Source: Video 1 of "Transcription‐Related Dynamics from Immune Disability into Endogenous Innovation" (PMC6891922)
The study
The authors culture human ovarian surface epithelium (OSE) cells in a shaken, floating system intended to produce three-dimensional material undergoing epithelial-mesenchymal transition (EMT, a change from epithelial to mesenchymal cell character). They inject this material into aged rhesus macaques and athymic nude mice and examine the thymus and immune system.

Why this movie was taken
It is part of the basic description of the culture method. OSE cells are kept from anchoring by dynamic shaking suspension in a mixed DMEM/F12/1640 medium, for about 15 days in the full procedure; routine two-dimensional culture is the comparison in the paper. The frames look like unstained transmitted-light microscopy in a single panel, with no fluorescent marker and no printed labels. The culture day, frame interval and scale are not given. It is not stated whether this is a time-lapse or a live view moved across the dish, or whether these cells were irradiated. The match to Video 1 is inferred from the unstained appearance and file order.

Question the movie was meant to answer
What form and arrangement do OSE cells take in this culture system, and do they attach or float?

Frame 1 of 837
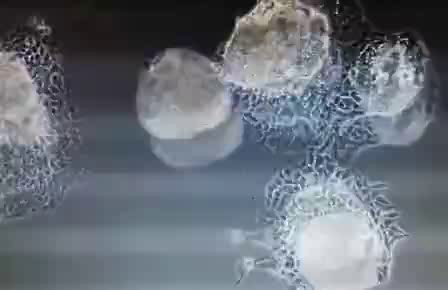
Human ovarian surface epithelium is a single, mesothelium-like layer covering the ovary, held to a basement membrane by integrins and to its neighbours by cadherins. It is unusually plastic: in other work, cultured mouse cells of this layer change shape, migrate faster and raise mesenchymal markers when given the right signal, and a similar shift is thought to help close the ovulatory wound (PMC7298016). Shaking denies the cells stable anchorage, so those that avoid detachment-induced death would be expected to cling to one another. The movie asks what form they then take, and whether they float or attach.

Here the culture is already organised into large, rounded, dense bodies, probably compact multicellular aggregates, though their interiors are too opaque to resolve cells. Two positions of the same group are superimposed in this frame, so the doubled outlines are not extra bodies and the weave of the fringe cannot be judged. Several bodies carry a fringe of cells, some projecting outward as spikes, and a strand of cells bridges neighbouring bodies. Cells may be leaving the compact masses and linking them, although cells still being recruited would look similar. One smooth body has almost no fringe, so the bodies differ in state. The flat-looking halos resemble outgrowth on a surface, so some attachment is possible; a single frame cannot settle it. Spiky edge cells could fit a mesenchymal-like form, but without markers they do not demonstrate EMT.

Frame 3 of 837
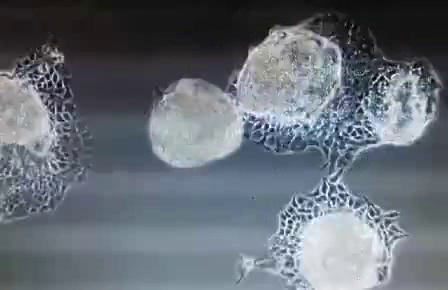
The cells around the dense bodies form a coherent network, and the clusters travel as a unit rather than remodelling over this interval. Every body, fringe and bridge is displaced by about the same amount while spacing and contacts are kept, so this is probably movement of the dish or view, or collective drift in the medium. It shows neither active migration nor proof of floating.

With a single position now in view, the fringe is a connected, mostly polygonal meshwork, with only a few edge cells projecting as spikes. Whether each mesh unit is a cell or a gap between thin cells is unresolved. The bridge narrows to a waist between smooth, concave free edges, which suggests tension, probably from actomyosin pulling through cell–cell junctions between anchored ends; in other epithelia, contractility at a free edge does put the neighbouring sheet under tension where it spans non-adherent ground (PMC4309897). This connectedness weakens the case for fully dispersed mesenchymal cells and would fit retained epithelial cohesion or a partial EMT.

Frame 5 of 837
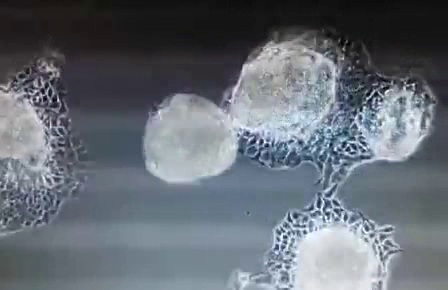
The cells keep their arrangement over this interval: bodies, meshwork and bridge shift together with no visible rotation, change in spacing or loss of contact. A small free particle in open medium, touching no cluster, moves by about the same amount, which makes movement of the dish or view more likely than drift of the clusters. Freely suspended bodies this different in size would probably turn or separate a little, so these may be resting on or attached to a common surface, although uniform flow is not excluded.

The cell sheet also differs by place. Its units are mostly polygonal between the two upper bodies but drawn out along the bridge's axis, which fits the tension proposed earlier. On the smaller upper body, the mesh continues onto a patchy, less uniformly dense mass. That body may be a sheet still compacting or an aggregate spreading back out; this interval cannot tell which.

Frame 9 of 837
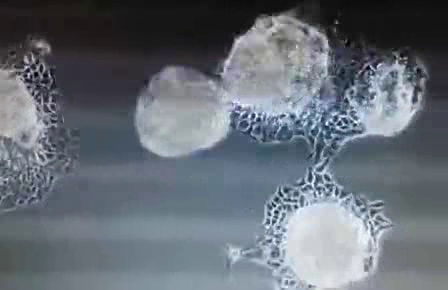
The cells hold their shared architecture while the view brings more of it in. Bodies, meshwork and bridge shift together, and the waist neither narrows nor breaks, so no active migration or remodelling is resolved. The sheet's outer margin above the upper bodies fades where illumination is dim, which should not be read as retraction.

The lower aggregate is now almost whole: one dense, smooth, round core with a ragged cell collar. From the collar a slender process, probably one elongated cell or a short chain, reaches into open medium and ends in a splayed tip. Such a tip could be a leading edge gripping a surface, which would fit local attachment, but a strand left by a broken bridge is also possible. Round core and spread collar together suggest strong cohesion inside and a looser, more motile state at the margin.

A faint mark remains near where the free particle last lay and did not follow the clusters. It is much paler than the particle was, so it is probably leftover image rather than a particle, and it says nothing about flow past the cells.

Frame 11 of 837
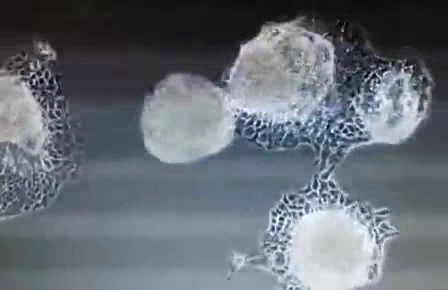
The cells keep their arrangement again: bodies, meshwork and bridge shift together by a similar amount, and individual mesh units beside the waist can be matched one for one. No neighbour exchange, division or thinning of the bridge is resolved, so its junctions are holding any tension without visible yielding. The smooth body also keeps its place against the large upper one despite having almost no fringe, through either adhesion or simple contact on a shared support.

As the group moves out of the dim zone, more of the sheet between the two upper bodies becomes visible, supporting the view that its earlier fading was illumination rather than retraction.

More of the cluster at the far side is now in view. Beneath its dense core, pale streaks fan outward into a broad mesh with a smooth outer edge. These may be elongated cells aligned between core and margin, as expected of cohesive outgrowth spreading on a surface, though a sheet being drawn inward could look the same.

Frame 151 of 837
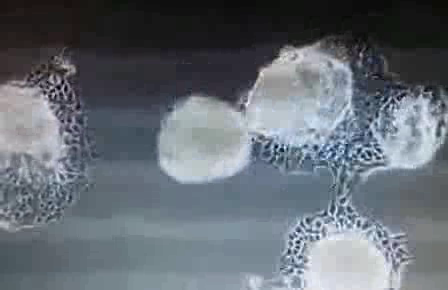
The cells hold the same architecture over this much longer stretch, so the cohesion is stable on the timescale filmed. The four dense bodies, the polygonal sheet and the waisted bridge keep nearly the same spacing and contacts, with no resolved spreading, compaction or loss of cells. Junctions within the bridge have therefore survived without visible thinning.

The whole group makes abrupt, reversible jumps, with the far cluster moving in step across open medium. The smooth body does not roll, the bridge does not buckle, and the slender process keeps its form and place on its collar while in view. Suspended bodies of different sizes would probably lag or turn as the medium reversed, so drift now looks less likely than dish or camera movement. This fits clusters resting on or attached to one surface, but camera movement alone would not test their grip. Softer speckling on the large body follows image quality and is not evidence of compaction.

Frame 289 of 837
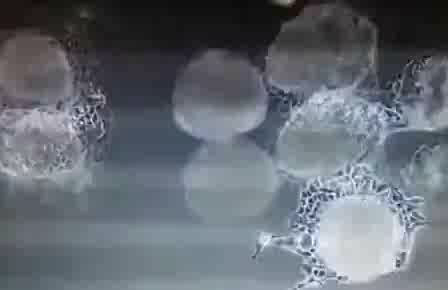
The aggregates have not divided, multiplied or come apart; the apparent second smooth body and doubled neighbours are two positions of the same group superimposed, as in frame 1. Their dense cores, cell sheet and waisted bridge keep the same contacts, and the smooth body still touches the large one.

The lower aggregate still carries its slender, splayed process, so that outgrowth has been neither withdrawn nor visibly extended. It projects beside an otherwise closed collar into open medium, which argues against a remnant of the main bridge, though an earlier, lost connection remains possible. A firm protrusion like this fits cells gripping a surface, but no contact point is visible.

The two superimposed positions lie nearly one body width apart, which shows how far the group is thrown between neighbouring frames. Beneath those jumps the view has crept steadily sideways since frame 151, bringing in more of the far cluster, and the upper bodies have turned together by a few degrees. The cells' contacts survive all of this unchanged, so their cohesion withstands the movement, although a shared support would also spare them any strain. Floating versus attachment remains unresolved.

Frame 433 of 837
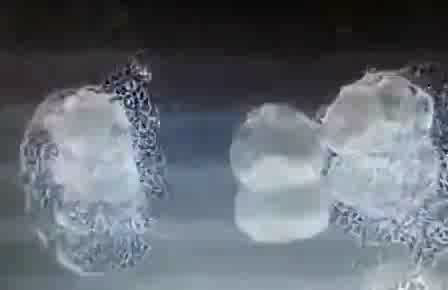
The aggregates show no resolved growth, separation or loss of cells. The stretched far core and doubled smooth body are again two positions superimposed; the former is one dense mass. The smooth body still meets the large one at a narrow contact, and the waisted bridge and slender process persist when in view. The separate far cluster holds its distance from the smooth body to about 1% while both jump by up to half a body width, and a small, separate rounded body also keeps pace. Bodies of such different sizes, loose in stirred medium, would be unlikely to stay in register so closely, so they probably ride on one moving support, settled or attached, though uniform flow is not excluded.

The far cluster, now seen whole, carries its sheet unevenly. Polygonal cells form a broad apron below the core and cover both flanks, while only a thin rim follows the upper edge, so the core lies off-centre. Much of the broad sheet ends in a smooth, convex rim rather than separate spikes, so its edge cells probably remain joined, perhaps under shared actomyosin tension. In other work, aggregates placed on an adhesive surface send out a monolayer that widens around them (PMC5691206), and this could be such outgrowth; a sheet folding around or compacting into the core could look similar. Cohesion is evident; attachment and EMT remain unproven.

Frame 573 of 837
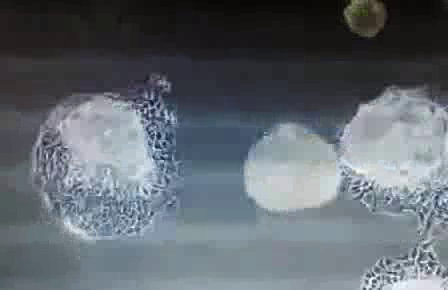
The aggregates keep the same organisation, with no resolved growth, fusion or loss of cells. The smooth body still meets its larger neighbour at a narrow contact. In other work, paired spheroids of human somatic cells widened such a neck over hours, and their fusion was followed for two days (PMC7387529); this pair may be weakly adherent or newly met, or the filming may simply be too short, since its real duration is unknown. The waisted bridge still runs into the lower cluster's cell collar.

The far cluster's polygonal mesh still covers both flanks and the broad lower side, with the upper edge nearly bare, and its smooth lower rim again suggests joined edge cells. Its distance from the smooth body has stayed within about 1% through the interval despite repeated jumps, so neither cluster is creeping toward or away from the other.

The small rounded body, compact and apparently fringeless, keeps the same distance from the smooth body as it had soon after frame 433. It looks closer in this frame only because a dimmed copy of its previous position is left over in the image, so this is not independent drift. Its constant spacing fits a settled body on the same support as the clusters, but does not show that it is attached.

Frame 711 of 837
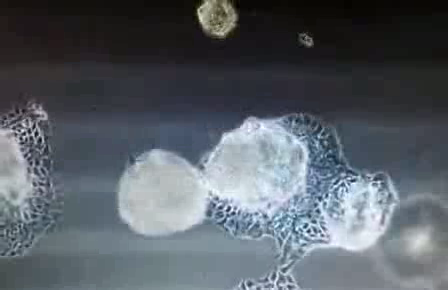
The cells show no resolved spreading, compaction or change of partners. What this clearer view adds is how the bodies join. The sheet between the large and smaller upper bodies is continuous, with a smooth concave outer margin running from one body's shoulder to the other, mirroring the concave edges of the bridge below. Such arcs fit tension shared through joined edge cells, probably by actomyosin, though dense packing could also shape them. On the smaller body, mesh grades into bright, patchy mass without a sharp boundary, so sheet and aggregate are probably one tissue.

The smooth body tapers slightly toward its narrow contact, hinting at adhesion rather than mere touching.

The group has now turned by about ten degrees since frame 9 and looks about 5% smaller. It shrank by the same proportion along and across, while its mesh pattern still matches the early one, so this is probably a change of view rather than compaction of the tissue. Bodies, sheet and bridge turned together without shearing, as one joined piece would. The small rounded body and a nearby speck keep their spacing from each other and, allowing for that change of scale, from the clusters. The defocused ring beside the smaller body lies at another depth and could be a bubble or droplet. Floating versus attachment remains open.

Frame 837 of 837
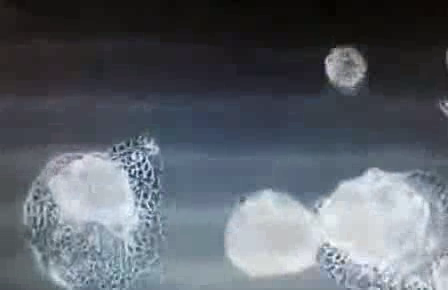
The OSE cells end the movie in the same mixed form: compact bodies joined to a cohesive, mesh-like sheet. The smooth body keeps its narrow contact with the large one, and I can resolve no growth, migration or partner exchange; slight differences in apparent size and spacing are probably image distortion.

The far cluster, again nearly whole, still has its off-centre core, with a thin rim of tissue along the upper edge and the broad sheet below. Its margin is mostly smooth, apart from one ragged flank tuft, which fits joined edge cells. Pale streaks still run from the core into the lower sheet, perhaps cells aligned by traction, though spreading and compaction remain indistinguishable.

A second fringeless, rounded body, larger than the small one, came into view after about frame 755. The small body, its speck and the clusters roughly keep their arrangement, but this newcomer swings toward and away from the clusters by up to about its own diameter between nearby frames, with little sideways change. It may be loose in the medium, which would make it the best candidate for a floating aggregate; overlapping images at the jumps could exaggerate the swing. The defocused ring stays put while the clusters jump, so it is not part of their layer. The small body and clusters probably lie at similar depth, as settled bodies would. Settling is not attachment, though: the movie shows cohesive three-dimensional aggregates, but does not prove anchorage, floating or EMT.

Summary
Ovarian surface epithelial cells in this culture are organised as dense, opaque bodies surrounded by cohesive, mesh-like sheets. At frame 1 this form already exists, so its assembly was not filmed. By frame 9 a polygonal sheet joins two upper bodies, and a waisted bridge with concave edges leads to a third. Actomyosin tension through cell–cell junctions probably shapes those arcs.

Through frames 151, 573 and 837 the cells show no resolved division, spreading, compaction or partner exchange. The smooth, nearly fringeless body keeps its narrow contact throughout. The separate far cluster, whole by frame 433, carries a broad sheet around an off-centre core. After about frame 755 a further fringeless body appears.

The displacement is mostly collective: jumps of half a body width or more ride on a slow sideways shift that later reverses. The joined group turns by about ten degrees between frames 9 and 711, with its internal pattern kept. An apparent loss of about 5% in size is equal in both directions, so it is probably a change of view. The clip does not repeat itself, but its real duration is unknown.

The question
The movie answers this partly. Form is clear: frames 9, 151 and 573 show compact, three-dimensional-looking aggregates joined to or surrounded by polygonal cell sheets, with few separate spindly cells. This is cohesion, compatible with retained epithelial character or partial EMT, but nothing here reports EMT markers. The authors describe floating spheroids of about 195 µm; the rounded bodies here differ more than twofold in width, and many are not free spheres but cores joined to sheets.

Attachment is not settled. The smooth body and far cluster, separated by open medium, keep their spacing to about 1–2% within each stretch while they jump, which favours a shared support or a moving view. Spread margins and the splayed process in frame 9 resemble the monolayer that aggregates send out on adhesive surfaces in other work (PMC5691206). Settled, unattached bodies or uniform flow could look similar. The small rounded body also keeps its place; its nearer position in frame 573 is a leftover image. Only the late body appears to move independently, between frames 755 and 803, so it may float, though image overlap could exaggerate this.

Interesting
1. The smooth body has almost no cell fringe, although its neighbours have sheets (frames 9 to 837), and the two other rounded bodies also lack one. They may be more compact, less motile, less viable, or simply not attached. The difference is clear; the cause is a guess. Viability dyes, E-cadherin and vimentin staining, and sectioning would test it; longer imaging would show whether the smooth body's neck widens into fusion, as in other paired spheroids (PMC7387529).

2. The bridge's waist and concave edges (frames 9 and 151) suggest cells pulling on anchored ends. I am moderately confident of tension, less so of its source. Laser cutting should make the edges recoil, and blebbistatin should relax the arcs, if actomyosin is responsible.

3. The far cluster's core is off-centre, with streaks entering its broad lower sheet (frames 151 and 573). Cells could be spreading directionally, or a sheet could be gathering into a core. The asymmetry is clear, its direction of change unknown. Time-lapse tracking of labelled nuclei, with paxillin staining for adhesions and repeats on non-adhesive dishes, would separate these.

